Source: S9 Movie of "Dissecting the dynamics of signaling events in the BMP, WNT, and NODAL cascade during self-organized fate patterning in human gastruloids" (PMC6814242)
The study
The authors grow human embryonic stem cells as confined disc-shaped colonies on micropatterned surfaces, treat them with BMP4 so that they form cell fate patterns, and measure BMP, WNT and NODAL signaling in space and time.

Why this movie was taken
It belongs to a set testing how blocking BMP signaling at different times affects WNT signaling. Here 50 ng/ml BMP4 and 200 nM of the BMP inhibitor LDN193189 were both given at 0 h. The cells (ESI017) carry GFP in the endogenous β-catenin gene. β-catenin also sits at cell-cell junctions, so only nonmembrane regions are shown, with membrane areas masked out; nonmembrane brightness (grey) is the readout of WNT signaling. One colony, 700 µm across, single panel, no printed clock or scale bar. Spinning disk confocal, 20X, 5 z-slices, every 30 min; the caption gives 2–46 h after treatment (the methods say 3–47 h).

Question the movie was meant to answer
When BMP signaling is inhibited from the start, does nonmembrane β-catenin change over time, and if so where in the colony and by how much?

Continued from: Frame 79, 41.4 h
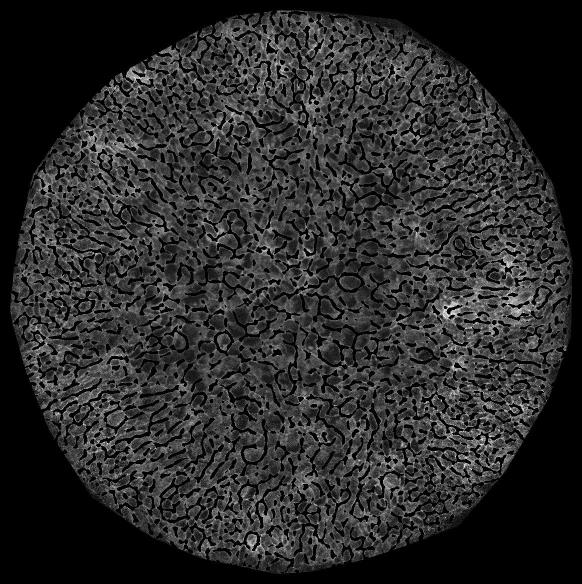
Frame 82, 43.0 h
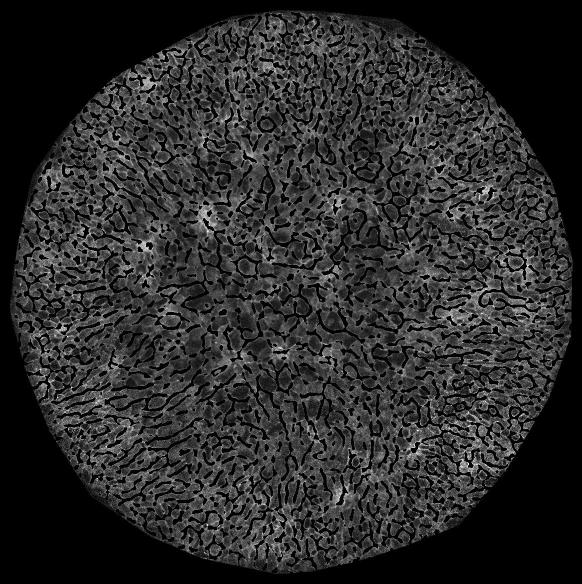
The confined sheet shifts its contractile activity from the right flank to other regions, while its WNT readout stays flat. The bright right-hand clusters are still strong at 42.0 h, weaken by 42.5 h and relax by 43.0 h into a band of cells stretched toward the rim. As they relax, borders converge elsewhere. By 42.5 h new foci stand left of centre, below the centre and at lower right. The inner left focus and two lower-right foci stay in place and are still bright at 43.0 h, whereas an upper-centre focus and one nearer the left rim fade. Release of tension on one side may let cells elsewhere contract, but independent pulses would look similar.

Cells on the right and lower-left flanks remain radially aligned, so outward tension probably persists after spreading has nearly finished. Central interiors stay dimmer than the closely packed outer belt, and neither changes. With no bright band or inward wave at 43 h, β-catenin gives no sign of a delayed WNT response escaping the BMP block.

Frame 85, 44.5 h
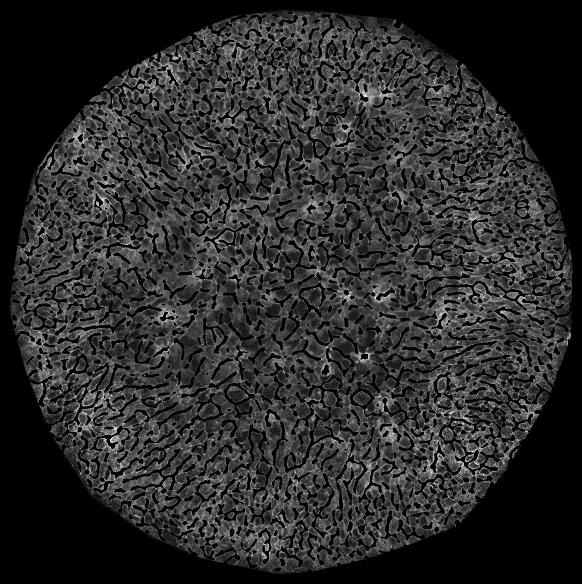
The confined sheet keeps rearranging through short, local contractions, now mostly around the centre and upper right, while its WNT readout stays flat. The two left foci that were bright at 43.0 h remain visible at 43.5 h and largely relax by 44.0 h, when a sharp star has formed in the upper left; that star in turn fades within half an hour. By 44.5 h borders converge at new foci in the upper right, right of centre and below it. A lower-left focus lasts from 43.5 h and one left of centre from 44.0 h, so some contractions outlive a single pulse.

Clusters on the right brighten again at 43.5 h while left foci are still active, which weakens my suggestion that release on one side permits contraction elsewhere. Independent pulses fit better. Right and lower-left cells stay radially stretched, suggesting sustained tension. Most central interiors remain dim, and β-catenin forms neither a ring nor an inward wave.

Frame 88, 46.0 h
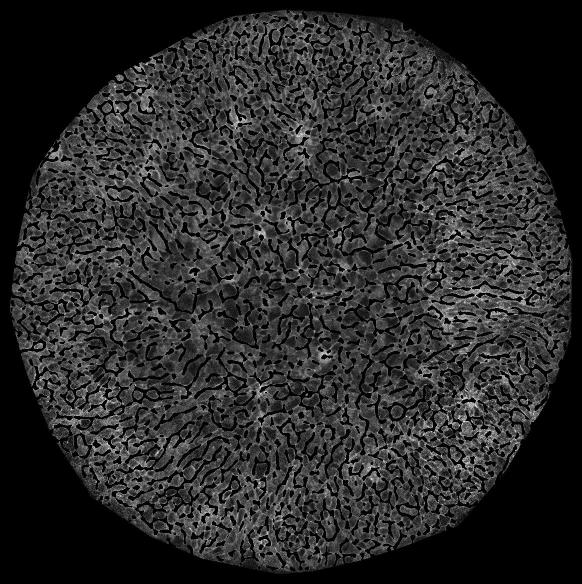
The confined sheet ends the movie still rearranging by contractile pulses, without a visible WNT response. The upper-right foci relax by 45.0 h as borders converge on an upper-centre star, which is sharpest at 45.5 h and loosens by 46.0 h. The left-of-centre and lower-left foci disperse, whereas one below the centre persists throughout, so not every contraction is brief. On the right flank, several foci visible at 45.5 h give way to a band of radially stretched cells by 46.0 h, consistent with tension there.

Nonmembrane β-catenin is therefore not constant from 2 to 46 h, but it makes no WNT band or inward wave. Above bare substrate its tissue average rises about 1.8-fold, nearly all of it by 25 h while the sheet was crowded, and then stays level. The late outer belt, about 1.5 times the centre, matches closer packing there, though it could include a small stabilised pool. A sister colony given BMP4 alone rises about fivefold in a band 100-200 µm inside its rim, which then spreads inward. The contrast fits the cascade in which BMP induces WNT ligands (PMC6234031): with receptor kinases blocked from the start, the destruction complex probably keeps degrading free β-catenin. With one colony each, replicates are still needed.

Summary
In BMP4-treated gastruloids, BMP receptors signal through SMAD1/5/8 and induce WNT ligands (PMC6234031). WNT then inhibits the destruction complex, so free β-catenin accumulates. Here LDN193189 blocked the BMP receptor kinases from the start, and nonmembrane β-catenin never formed a bright band or an inward wave.

The colony changed shape instead. By 5 h it began to pull off the lower-left margin, and by 12.6 h it was angular, with crowded, brighter cells in its outer part. Contraction, with one abrupt step near 10 h, reached about half the pattern area by 20-21 h. The sheet then re-spread, leaving about 16% bare at 30.3 h, mostly a lower-left sector, and nearly filling the pattern by 37.9 h. Proliferation, crawling and lower edge tension could each have contributed. Throughout, cell borders converged on star-shaped foci, many lasting under an hour. By 46 h, outer cells were packed and radially stretched, most clearly on the right, around a dimmer centre of larger cells.

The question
Β-catenin changes, but not in a WNT-like way. Above bare substrate, its tissue average rises about 1.8-fold, nearly all by 25 h. Up to about 20 h the total over the sheet does not rise while its area shrinks, so crowding explains the early increase; later the amount grows with covered area. The centre is brightest at 20-28 h and then dims, while a shallow belt 40-120 µm inside the rim ends about 1.5 times the centre, with cell borders about 1.6 times as dense there.

In a sister colony given BMP4 alone, β-catenin 100-200 µm inside the rim rises about fivefold between 2 and 35 h, in a band that appears around 26-28 h and spreads inward. The two colonies cannot be told apart by a ring at 20 h; from about 28 h they can. LDN from 0 h therefore removes the WNT band. The movies show one colony per condition, denser junctions can leak past the mask, and a small stabilised pool in the late belt is not excluded.

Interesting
Contraction and re-spreading do not need the BMP block: sister colonies with BMP4 alone or later LDN also contract, to 60-80% of the pattern by 12-14 h, and re-spread. The colony blocked at 0 h contracts deeper and refills later, at about 38 h instead of 22 h with BMP4 alone. BMP signaling may speed recovery, but one colony each cannot show that. Two of the sister colonies share its abrupt step near 10 h, which suggests handling. Repeat with replicates, myosin inhibition and cell counts.

Star-shaped foci form and dissolve, often within an hour, in all four conditions, so they do not report WNT. They may be pulsed apical constrictions or rosettes, though extrusion or mitotic rounding could explain some. I am fairly confident that cells converge, less so about the mechanism. Image myosin, ZO-1 and nuclei every few minutes, then inhibit ROCK.

Outer cells become radially stretched from about 34 h and are most aligned near 41 h, while the outer tissue is greyer and denser. Sustained tension may align and crowd cells, or a little β-catenin may be stabilised there. The alignment is clear; its cause is uncertain. Use laser cuts to measure tension, and nuclear β-catenin plus a TCF reporter, with a WNT secretion inhibitor, to test stabilisation.

